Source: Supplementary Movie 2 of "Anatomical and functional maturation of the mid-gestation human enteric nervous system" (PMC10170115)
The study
The authors collect donated second-trimester human fetal intestine (13–23 postconceptional weeks, PCW), examine the organisation of its enteric neurons, and film intact pieces of gut outside the body to test how gut movement develops with age.

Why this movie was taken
It is one of a series of jejunum recordings at different ages (14, 18, 21 and 22 PCW); this one is 18 PCW. A 30 mm segment is pinned at its mesenteric border in an organ bath of circulating, gassed Krebs solution at 37 °C and filmed from above with a monochrome camera. No drug is described for this movie, and there is no stain or fluorescent marker: the pale tube is the gut. Single panel; proximal is left, distal is right. A 10-minute recording made at 3.75 frames/s, played at 20x speed. No clock or scale bar is visible in the frames supplied.

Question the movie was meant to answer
What movements, if any, does the isolated jejunum make at this age, and how are they distributed along the segment and over time?

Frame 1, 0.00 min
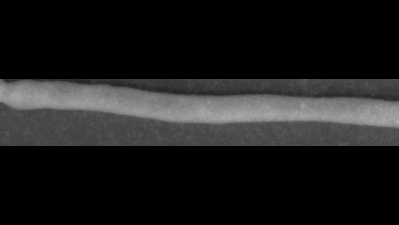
This isolated 18 PCW jejunum is a tube of epithelium and mesenchyme wrapped in an inner circular and an outer longitudinal smooth muscle layer. Circular muscle narrows the lumen, whereas longitudinal muscle shortens the wall. In mature gut, interstitial cells of Cajal pace the muscle with slow waves, and myenteric neurons between the two layers coordinate excitation and inhibition so that a contraction can travel and propel content. From other work, enteric neurons have colonised the whole human gut well before this age, but their circuits are still maturing, and in animal embryos the first gut contractions are driven by muscle without neurons. With brain and extrinsic nerve input cut off and no drug described, any movement here must arise within the wall; its presence alone will not separate muscle, pacemaker and neural origins.

At the start the wall holds no deep ring constriction: calibre changes only gently along the segment, and the close-up stretch has nearly parallel edges. The narrowing at the extreme proximal end, with a slight bulge beside it, could be local contraction or simply the way that end is secured. The muscle may be relaxed, between contractions or under even tone; a single frame cannot distinguish these.

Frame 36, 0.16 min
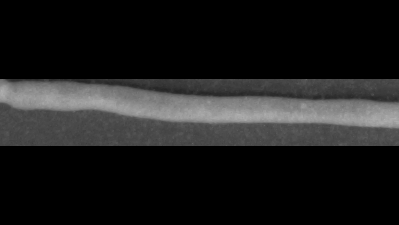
The circular muscle contracts in short, local bursts, so this 18 PCW wall is already active without any outside drive. About a quarter of the way along from the proximal end, a narrow ring-like notch begins within about 2 s, is deepest by 3–5 s and has opened by 6 s, as shallower indentations appear just proximal to it. A weaker constriction near the distal end peaks at about 5 s, shifts slightly proximally as it broadens, and relaxes by 9 s.

The long middle stretch forms no comparable ring, so a single wave sweeping the segment does not explain both sites; they probably fired independently. The proximal sequence could be a short oral-going spread or separate neighbouring contractions. Muscle or pacemaker excitation with poor long-range coupling would fit, but local neural input is not excluded.

The narrowing at the extreme proximal end disappeared and returned, so it now looks more like wall movement than fixed securing.

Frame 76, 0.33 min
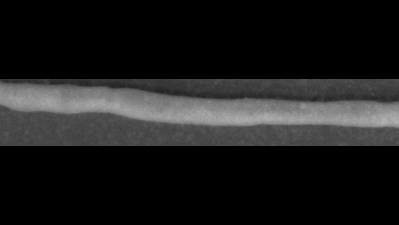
The circular muscle repeats its earlier pattern at nearly the same two sites, which points to favoured initiation zones rather than random twitches. The proximal ring re-forms by 11 s and is deep by 13 s, roughly 9 s after the first. The distal constriction returns at 13–14 s and fades by about 18 s. Slow waves from developing interstitial cells or intrinsic muscle rhythm could set this interval, but two cycles cannot establish a rhythm.

The proximal ring does not simply relax in place. Its notch slides distally by about 3% of the visible length within some 3 s, while a shallower narrowing extends on its oral side. By 15 s the constriction spans roughly a fifth to a third of the length, and by 17–18 s only shallow indentations remain, further orally, with the extreme proximal end narrowing again. Excitation therefore seems to leave this zone in both directions, weakening as it goes, although neighbouring muscle firing in turn could mimic this.

The middle stretch again forms no deep ring. The two sites' similar timing makes their independence less certain. By 20 s the wall has largely relaxed, with a faint dent at the proximal initiation site.

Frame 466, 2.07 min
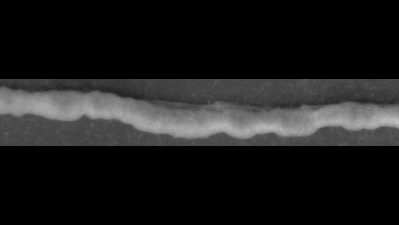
The wall has moved from two active sites separated by relaxed gut to activity along most of the segment. Until about 0.8 min the proximal and distal rings keep beating roughly every 9–10 s while the middle stays smooth. With each proximal beat the notch slides distally from about 28% to 32% of the visible length within some 4 s, so this zone sends a short distal-going wave. From about 1.05 min, circular muscle adds constrictions in the middle stretch, first near two-thirds of the length and then just past halfway. By 2.07 min several indentations keep almost the same positions while deepening and easing every 8–10 s. Phasic contraction is therefore probably superimposed on raised local tone.

Neighbouring mid-segment constrictions often deepen at different moments, and no wave crosses the whole length. This looks more like local squeezing and mixing than propulsion. The tube has also bowed away from its mesenteric border, exposing a strip of mesentery by 1.7 min, and is wider mid-segment. Longitudinal shortening or displaced contents could explain the widening, but tissue rotation or loosened pinning could contribute. Muscle, pacemaker and neural drive remain unresolved.

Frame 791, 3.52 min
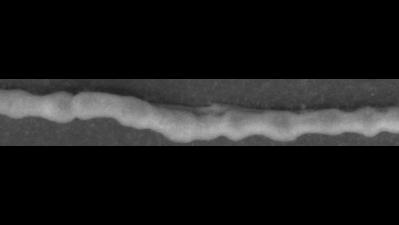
The gut now bends as well as squeezes. From about 2.3 min the stretch just distal to the proximal ring site rises beat by beat into a smooth arch, concave on its antimesenteric side. It is high by 3.18 min, holds for about 18 s, then largely flattens within about 2.5 s. Uneven longitudinal muscle shortening, stronger on the concave side, could build it, and relaxation could release it; passive buckling, a slipping pin or bath flow could explain so abrupt a release.

Circular constrictions meanwhile start to travel. Near the proximal end they run distally from about 6% to 13% of the visible length in 6–7 s, and about 4 s later the wall tightens where the arch begins, repeating every 8–8.5 s. In the distal fifth they run orally, from about 87% to 79% in 4–5 s, every 8 s. Opposite directions at once suggest separate pacing zones; fetal muscle ripples likewise run both ways and survive nerve block (PMC10418201). Mid-segment constrictions keep nearly fixed positions while pulsing about every 9 s, supporting held local tone. No wave crosses the segment, and muscle, pacemaker and neural drive remain unseparated.

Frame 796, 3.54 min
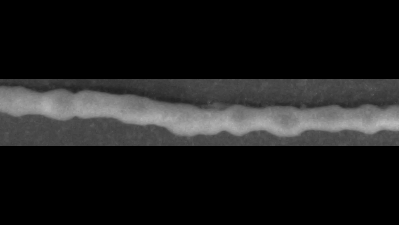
The gut keeps unbending and swings back toward its mesentery within about a second, covering most of the exposed mesenteric strip. The bend distal to the arch moves furthest, but about nine-tenths of the visible length shifts the same way, typically by a tenth of a gut diameter, so this is more than a local contraction. Release of uneven longitudinal muscle shortening could straighten the tube. The shared shift suggests that the gut also rolled about its mesenteric attachment, or was moved by slackening pins or bath flow.

Circular muscle lets go at the same time. The constriction near mid-length opens within about 2–3 s, and the neighbouring ones become shallower while their bulges travel with the tube at the same spacing, so part of their tone is still held. The distal-going proximal wave reaches the oral side of the bulge beside the arch, where the wall narrows and brightens, then begins to fade. Bending and squeezing easing together fits a fall in shared excitation, or inhibition reaching much of the segment, though sudden unloading of the wall could also relax it. The swing should not be counted as propulsion.

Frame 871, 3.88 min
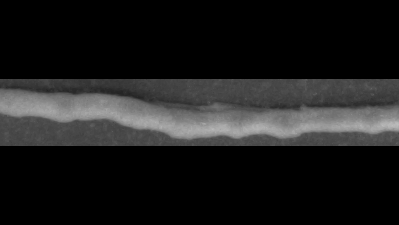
The circular muscle now relaxes along the segment and enters a quiet phase, so activity at 18 PCW appears to come in bouts. The narrowing oral to the proximal bulge largely opens within about 3–4 s, and the distal ring flattens by 3.65 min. Neither deep ring is seen again through 3.88 min. The clock has not stopped, however: the middle and distal wall still sways away from the mesentery and back by nearly a tenth of a gut diameter, peaking near 3.70 and 3.85 min, about 9 s apart. Slow waves or muscle rhythm therefore probably continue without driving rings; waning excitation or neural inhibition could be the reason. In fetal mouse gut, enteric neurons group muscle ripples into such bouts and pauses (PMC10418201), but nothing here tests that.

The mid-segment bulges flatten mostly on their mesenteric side and lose their darker centres, probably because contents spread as neighbouring constrictions open. Shallow antimesenteric notches remain, so some local tone may persist, though rotation could exaggerate this asymmetry.

The first sway also re-exposes the mesenteric strip within about 7 s, while a gentle arch returns proximally. Repeated, reversible sway makes a one-way pin slip a less complete explanation.

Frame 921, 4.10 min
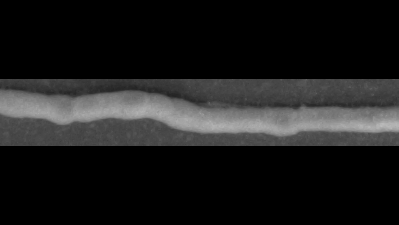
The gut ends its brief rest by bending rather than by restarting its ring beat. Until about 3.95 min the wall shows only its small 9 s sway. An arch, concave on its antimesenteric side, then forms distal to the proximal bulge by 4.02 min and peaks near 4.06, close to when the next sway toward the mesentery was due. One rhythm may therefore drive both, with more muscle recruited. Within about 2 s the crest shifts distally by roughly a tenth of the visible length, and the arch has partly flattened by 4.10 min. Its recurrence favours repeated, uneven longitudinal muscle shortening that can travel briefly, although passive buckling or rolling could move the bend too. It is not a propulsive ring.

The scalloped mid-segment edge smooths as the arch grows, leaving one main bulge. Local circular tone probably eased, although pull from the arch or rotation could also straighten the wall. The surviving bulge sharpens on its distal side at about 3.99 min, then softens, consistent with a small circular contraction there. The proximal bulge also stays in place with a darker centre, perhaps retained contents. With no deep ring recurring, circular excitation still looks weak, and what drives the bend remains unresolved.

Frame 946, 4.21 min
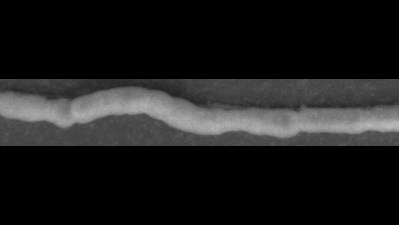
The circular muscle resumes its local contractions, ending the quiet phase. The distal ring re-forms by 4.13 min, is deepest at about 4.15–4.17 min and eases by 4.21 min, a time course like its earlier beats. The notch distal to the surviving mid-segment bulge deepens over the same seconds, then a shallow indentation appears on that bulge's oral side. By 4.19–4.21 min, a constriction also sharpens where the proximal arch begins. This distal-to-proximal order could reflect loose coupling, but no continuous ring links the sites, so it is not evidence of a propagating wave.

The arch flattens by about 4.13–4.15 min, then rebuilds within about 3 s, its crest again shifting distally. It peaks roughly 10 s after the previous arch, near the rings' earlier interval. This favours active, phasic longitudinal shortening over pin slippage or bath flow, perhaps sharing excitation with circular muscle. Two cycles cannot establish a rhythm, or show whether pacemaker cells, muscle or neurons drive it.

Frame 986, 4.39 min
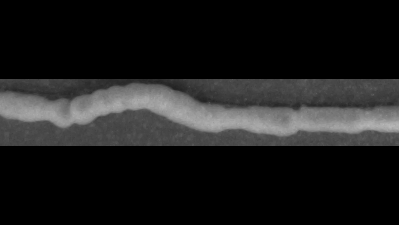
The wall repeats its whole cycle, so bending and squeezing now look like parts of one local rhythm. The arch peaks near 4.24 min with its crest a little further distal, flattens within about 2-4 s, stays low until 4.33 min and is rebuilt by 4.39 min. This third return, again about 9-11 s later, strengthens the case for phasic longitudinal shortening over pin slip or drifting bath flow.

The distal ring is deepest at about 4.30-4.33 min, roughly 9 s after its last peak and again while the arch is low. An indentation then forms oral to the mid-segment bulge, followed by sharpening of the constriction where the arch begins. This repeated distal-to-proximal order makes loose coupling more likely, perhaps through oral-going slow waves, although no continuous ring travels between sites and similar independent rhythms could mimic it.

Fine scallops line the rebuilt arch, including its convex side, where bending alone should not wrinkle the wall; shallow circular contraction probably accompanies the shortening. Pacemaker and neural contributions remain unseparated.

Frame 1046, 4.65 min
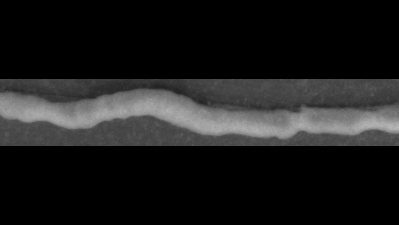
The muscle keeps its local cycle going with little change in timing, so this active bout now looks like a sustained rhythm. The arch sinks by about 4.48 min, starts rebuilding by 4.52, is high again at 4.57 and is subsiding by 4.65, about 10 s after the previous peak. The distal ring deepens as the arch falls, at about 4.43–4.48 and again at 4.61–4.65 min.

The distal ring now returns every 9–9.5 s but the arch only every 10 s, so the ring's lead over the next arch has stretched from about 4 s to 6 s. The two look like separate oscillators with weak coupling rather than one oral-going wave with a fixed delay. Nearer the arch, the wall indents oral to the mid-segment bulge at 4.52 min, just before the arch rises and scallops again, as before; short oral-going coupling there remains possible. The arch's crest moves distally, roughly 5% of the visible length, which may be mechanical, as wall on its oral side relaxes.

The constriction where the arch begins opens almost completely by 4.65 min, so it is a transient contraction rather than a fixed fold. Such reversible squeezing probably shuffles contents locally. Regular timing suits slow-wave or muscle pacing but does not exclude neurons.

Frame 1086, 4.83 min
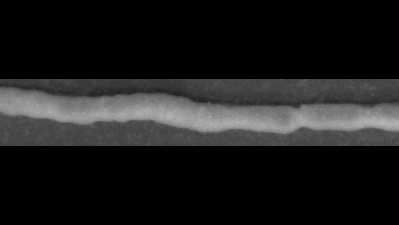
The wall runs through another full contraction cycle and then relaxes along most of its length. As the distal ring eases after 4.65 min, the antimesenteric wall indents oral to the mid-segment bulge and a sharp constriction re-forms where the arch begins, both present by 4.69. The arch peaks at 4.74, about 10 s after its last peak. The distal ring is deepest at about 4.76, only some 8 s after its last beat and almost with the arch rather than as it falls. The middle and proximal sites also come on too close together to order. Distal-first coupling therefore gains no support here; the sites contract nearly together.

The arch rises with a fairly smooth oral limb, which narrows and scallops over the next 1–3 s, with ripples also at the proximal end. Longitudinal shortening may therefore lead and circular contraction join in. Scallops, proximal constriction and most of the arch then subside within about 2–4 s, suggesting that both layers relax together after shared excitation, whether from slow waves, muscle or neurons. No ring crosses the segment.

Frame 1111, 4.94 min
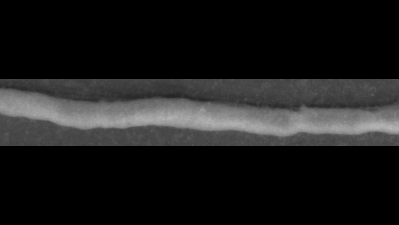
The muscle spends most of this interval relaxed, and one beat is nearly lost. By the earlier rhythm the arch should be peaking at about 4.91 min, but it sinks slowly until 4.89 and then drops further within about 1.3 s. By 4.94 min only a low, broad rise has appeared, with its crest more distal than before, so the next shortening may just be starting. The distal ring, however, does tighten near 4.92 min, about 10 s after its last beat, though only about a third as strongly. The distal clock therefore kept time while muscle response failed or weakened, through either reduced excitation or inhibition; the movie cannot say which.

The quick drop carries the mid-segment along and re-exposes a thin strip of mesentery, while the proximal end barely moves. Rolling or passive recoil after longitudinal relaxation probably contributes. The antimesenteric dip between the mid-segment bulges also smooths by 4.94, consistent with easing residual circular tone, although rotation could mimic it. No new deep ring or propagating wave appears.

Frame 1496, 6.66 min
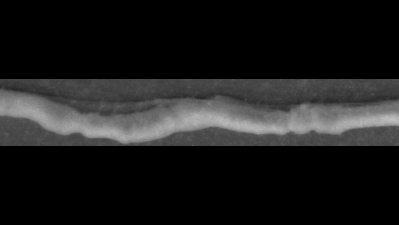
The muscle goes through its strongest bout so far, rests, and starts another. From about 5 min the arch returns every 10 s and grows, until between 5.48 and 5.99 min each beat carries the mid-segment toward its mesentery by about a gut diameter. Rings deepen with it near a quarter and near two-thirds of the length and distally. After a last beat at 6.13 min, arch and scallops collapse together within a few seconds, and the wall stays nearly straight and smooth until 6.33. Similar spacing with growing size suggests wider muscle recruitment rather than faster pacing.

The distal ring beats every 9.3 s, so its lead over each arch lengthens from about 4 s to 7–8 s through the bout: its zone seems only weakly coupled. The notch near two-thirds of the length, by contrast, precedes each arch by a steady 2–4 s, fitting short oral-going spread.

New arches then come at 6.37, 6.53 and 6.66 min, the last still rising, their crest now mid-segment. At 6.66 notches appear proximally and clustered distally, while the proximal stretch sags from its mesentery, probably under the same pull. No ring crosses the segment, and neural input remains untested.

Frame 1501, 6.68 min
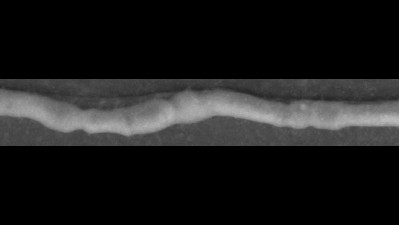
The longitudinal muscle is probably still shortening in this beat. Within about 1.2 s, the mid-segment wall swings toward its mesentery by roughly a third to a half of a gut diameter. The crest rises more than the wall on either side, so the arch itself steepens. The proximal sag also lifts and covers part of the exposed mesentery, while the extreme proximal end barely moves. That shared lift resembles the fast swing at 3.54 min, and rolling or passive recoil probably adds to active shortening.

Circular muscle seems to join in on the oral side of the arch: an indentation sharpens beside the mid-segment bulge and a small crease appears in the sag, though bending could fold the wall too. The clustered distal notches soften but keep nearly the same positions, so those contractions are probably easing in place. This fits the earlier distal-before-proximal order, but no ring travels between the sites, and the swing should not be counted as propulsion.

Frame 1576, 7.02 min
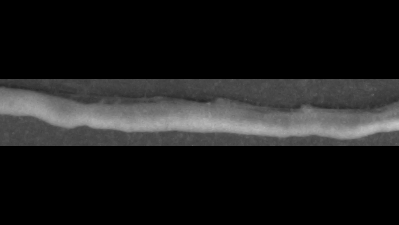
The longitudinal muscle relaxes from this beat, the largest since the 6.33 min rest, and manages only a weak one next, so the bout has stopped growing. The arch collapses largely within about 3 s. A low, smooth arch returns at about 6.90 min, roughly 13 s after the last, and fades by 7.02. With few scallops this time, circular muscle probably contributed little, and the clustered distal notches have also faded. A shallow proximal notch persists near its usual site, perhaps as local tone or a fold.

The distal end bends slightly at 6.85, before the weak arch, then more strongly and with tapering at 7.02, about 10 s later. This again fits distal-first, oral-going coupling, although the arch that should follow is not yet seen.

Small surface spots slide to the mesenteric edge when the arch is low and back onto the wall when it rises. The tube therefore rolls with each cycle, strengthening the earlier suggestion; arch height overstates shortening. No ring crosses the segment.

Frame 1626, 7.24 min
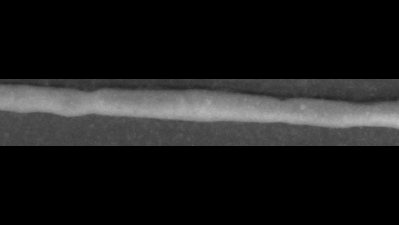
The longitudinal muscle completes the expected beat: the mid-segment arch rises by 7.05 min, about 2 s after the distal bend, then subsides by 7.16. This adds another case of distal-first, possibly oral-going coupling. Clustered distal notches sharpen with the arch and ease as it falls, so circular muscle joins in briefly.

The distal end bends again at 7.16, about 8-9 s after its last bend, but the gut then responds differently. By 7.20 nearly the whole segment has straightened and swung toward its mesentery, covering the exposed strip, with no arch. Surface spots move from the mesenteric edge well onto the wall, so the tube rolled. Shared longitudinal shortening could drive this, but passive recoil or loosened pinning could contribute.

At 7.20 the proximal notch indents both edges beside a bulge, then eases by 7.24; local circular contraction now explains it better than a fold alone. No ring crosses the segment, so the swing is not propulsion.

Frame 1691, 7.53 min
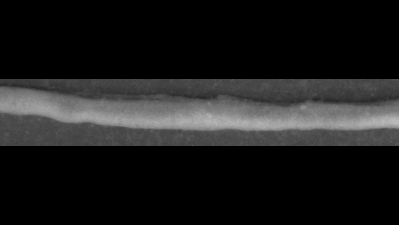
The longitudinal muscle produces another weak beat, and the swing toward the mesentery now repeats as part of the cycle. The wall sinks back by 7.34 min, while the distal end bends upward, about 11 s after its last bend. A low mid-segment arch follows at 7.39. Within another 2–3 s the arch has flattened and the tube straightened, completing a swing that peaks near 7.42, about 11 s after the previous one. This swing is smaller and leaves part of the proximal mesenteric strip exposed. By 7.50 the wall has sunk again, and it is starting the next rise as the interval closes.

Surface spots again move onto the wall during the swing and return to the mesenteric edge, confirming reversible rolling. This weakens pin slippage as the explanation, but does not separate active shortening from recoil.

With the arch, a notch deepens distal to it, indenting both edges before easing by 7.43, so circular muscle probably contracts there briefly. The proximal constriction also loosens, its mesenteric side opening first and its antimesenteric dent softening only by 7.53. No ring travels between these sites, so the activity remains local, with its pacing source unresolved.

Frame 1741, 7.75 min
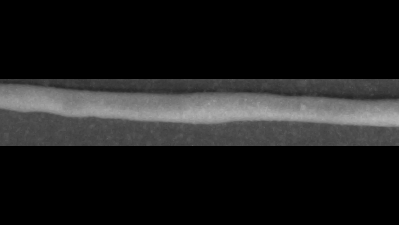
The longitudinal muscle has probably settled into a steadier rhythm. The middle of the gut swings toward its mesentery by 7.56 min, sinks back by 7.67, then swings again by 7.71, about 9–10 s later. Each rise takes about 2 s, whereas the fall takes 6–7 s. Fast rise and slow return suit active shortening followed by relaxation, weakening passive recoil as the driver. The second swing is still held at 7.75. Surface spots ride onto the wall each time, so rolling still contributes.

A low arch forms distal to the mid-segment bulge with both swings. Both edges shift together, so this is mostly bending; a small notch beside the bulge could be brief circular contraction. The proximal notch barely changes, fitting held tone or a fold.

The visible distal end moves less than half as far as the middle, and at the same moment. Its "bends" may here be sag against a steadier end, so these two swings show no distal-first order. No ring crosses the segment.

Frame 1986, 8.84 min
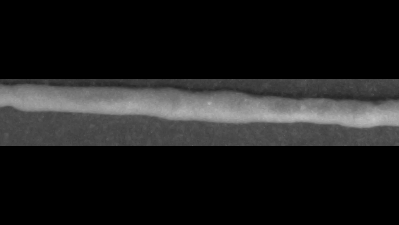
Circular muscle has become the main actor again. The mid-gut swings carry on about every 9–10 s to 8.18 min, and the wall is smoothest near 8.0, so circular tone was probably low. Rings then restart near 30% of the length at about 8.2–8.3 min, and by 8.34 two shallower ones sit orally, so spread there was briefly oral-going. From about 8.4 min squeezing settles into a roughly 10 s cycle.

In each cycle a constriction indents the distal end, appears about three-quarters of the way along, and moves on orally to about 60% of the length over the next 5 s. In the stronger cycle a notch on both edges follows near mid-segment at 8.63. These repeats make oral-going spread in the distal half convincing.

A proximal ring forms near 31% of the length each cycle, now running distally and weakening to about 44% within some 10 s. Little passes the middle; the opposing fronts may meet and extinguish in refractory muscle. Two initiation zones pacing opposing slow waves would fit, though neurons are not excluded.

The more proximal notch seen at 7.75 has gone, so it was reversible. Full-length propulsion is still absent.

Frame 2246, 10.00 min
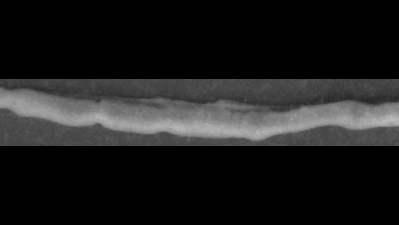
The circular muscle beats locally to the end of the recording, with sustained tone added. A ring near 40% of the length recurs about every 9–10 s from 8.98 min; its antimesenteric notch never fully opens from 9.67 to 10.00 min, but deepens at 9.75 and again near 9.9. A small notch at about 60% deepens with it.

In the distal part, spread now runs both ways. In the last cycles constrictions leave the region around three-quarters to four-fifths of the length, one moving orally to about two-thirds and one distally to about 87–90%, each within 4–5 s. This suggests a pacing zone there, as well as loose oral-going coupling to the middle.

At 10.00 min a sharp ring also indents the wall near the quarter-length site that fired in the first seconds. Faint dents at the same place at 9.66 and 9.82 show it building on a 10 s beat, so a favoured zone probably survived. It comes about 5 s after the mid-segment notch deepens, so the two beat out of step.

The gut has bowed away from its mesentery again, sagging most between beats, perhaps as longitudinal muscle relaxes. No full-length wave appears, which suits local mixing; muscle, pacemaker and neural drive remain unseparated.

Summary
This isolated 18 PCW jejunum generates local, rhythmic movement within its own wall. Circular muscle makes short rings, while longitudinal shortening probably bends the tube. At first, rings recur roughly every 9–10 s near one-quarter of the length and near the distal end. From about 1.05 min the middle is recruited, and by 2.07 min constrictions occupy most of the segment. They deepen until a whole-segment swing at 3.54 min, after which rings pause until about 4.1 min while a faint 9 s sway continues.

Two arching bouts follow. The first collapses just after 4.74 min; the second is the strongest of the recording, swinging the mid-gut by about a gut diameter at 5.5–6.0 min, and collapses after 6.13. Weaker arches and rolling swings run to 8.18 min on a smoothing wall. Rings then return, spreading toward the middle from both sides at 8.5–8.9 min. By 10.00 min the gut sags, yet beats locally again near its first proximal site.

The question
The movie largely answers the question. The jejunum makes local circular constrictions, whole-wall bends and rolling swings, mostly on an 8–11 s cycle whose strength rises and falls in bouts. Constrictions travel only short distances, and in both directions: distally in the proximal part (0.2–0.8, 2.9–3.5 and 8.5–8.9 min) and orally in the distal part (2.9–3.5 and 8.5–8.9 min). No full-length propulsive wave was found at any time. Cellular drive, maturation and true shortening remain unresolved, and one specimen cannot represent the age.

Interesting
1. The beat continues while its strength collapses: the wall sways through the pause at 3.6–4.0 min, and a weak distal beat arrives on time at 4.92. Pacing may be set separately from muscle recruitment. The three clearest bouts end at 3.54, 4.76 and 6.15 min. In fetal mouse gut, neurons group muscle ripples into bouts (PMC10418201), and in adult mouse gut tetrodotoxin abolishes a minute-scale grouping but not the contractions (PMC7817771). The paper's 18 PCW duodenum recorded in tetrodotoxin keeps 9–10 s ripples without whole-length swings, but the 14 and 21 PCW jejunum recordings lack swings too, without the drug, so neural grouping is only a possibility. Filming this jejunum before and after tetrodotoxin, then with an ANO1 blocker, would test it.

2. The segment behaves as several weakly coupled pacing zones. In the arching bouts the distal ring runs at about 9.3 s and the arch at 10 s, so its lead stretches from about 4 s to 6–8 s. I am fairly confident of the timing, not of its source. Multi-site electrical recording and cutting between zones would test it.

3. The wall's position drifts over minutes beneath the beats: the mid-gut edge moves away from the mesentery, returns near 8–8.8 min, then sags again. Slow longitudinal tone could contribute, but pins, flow and rolling could too, so confidence is low. Isometric force recording with tracked surface markers would distinguish these.

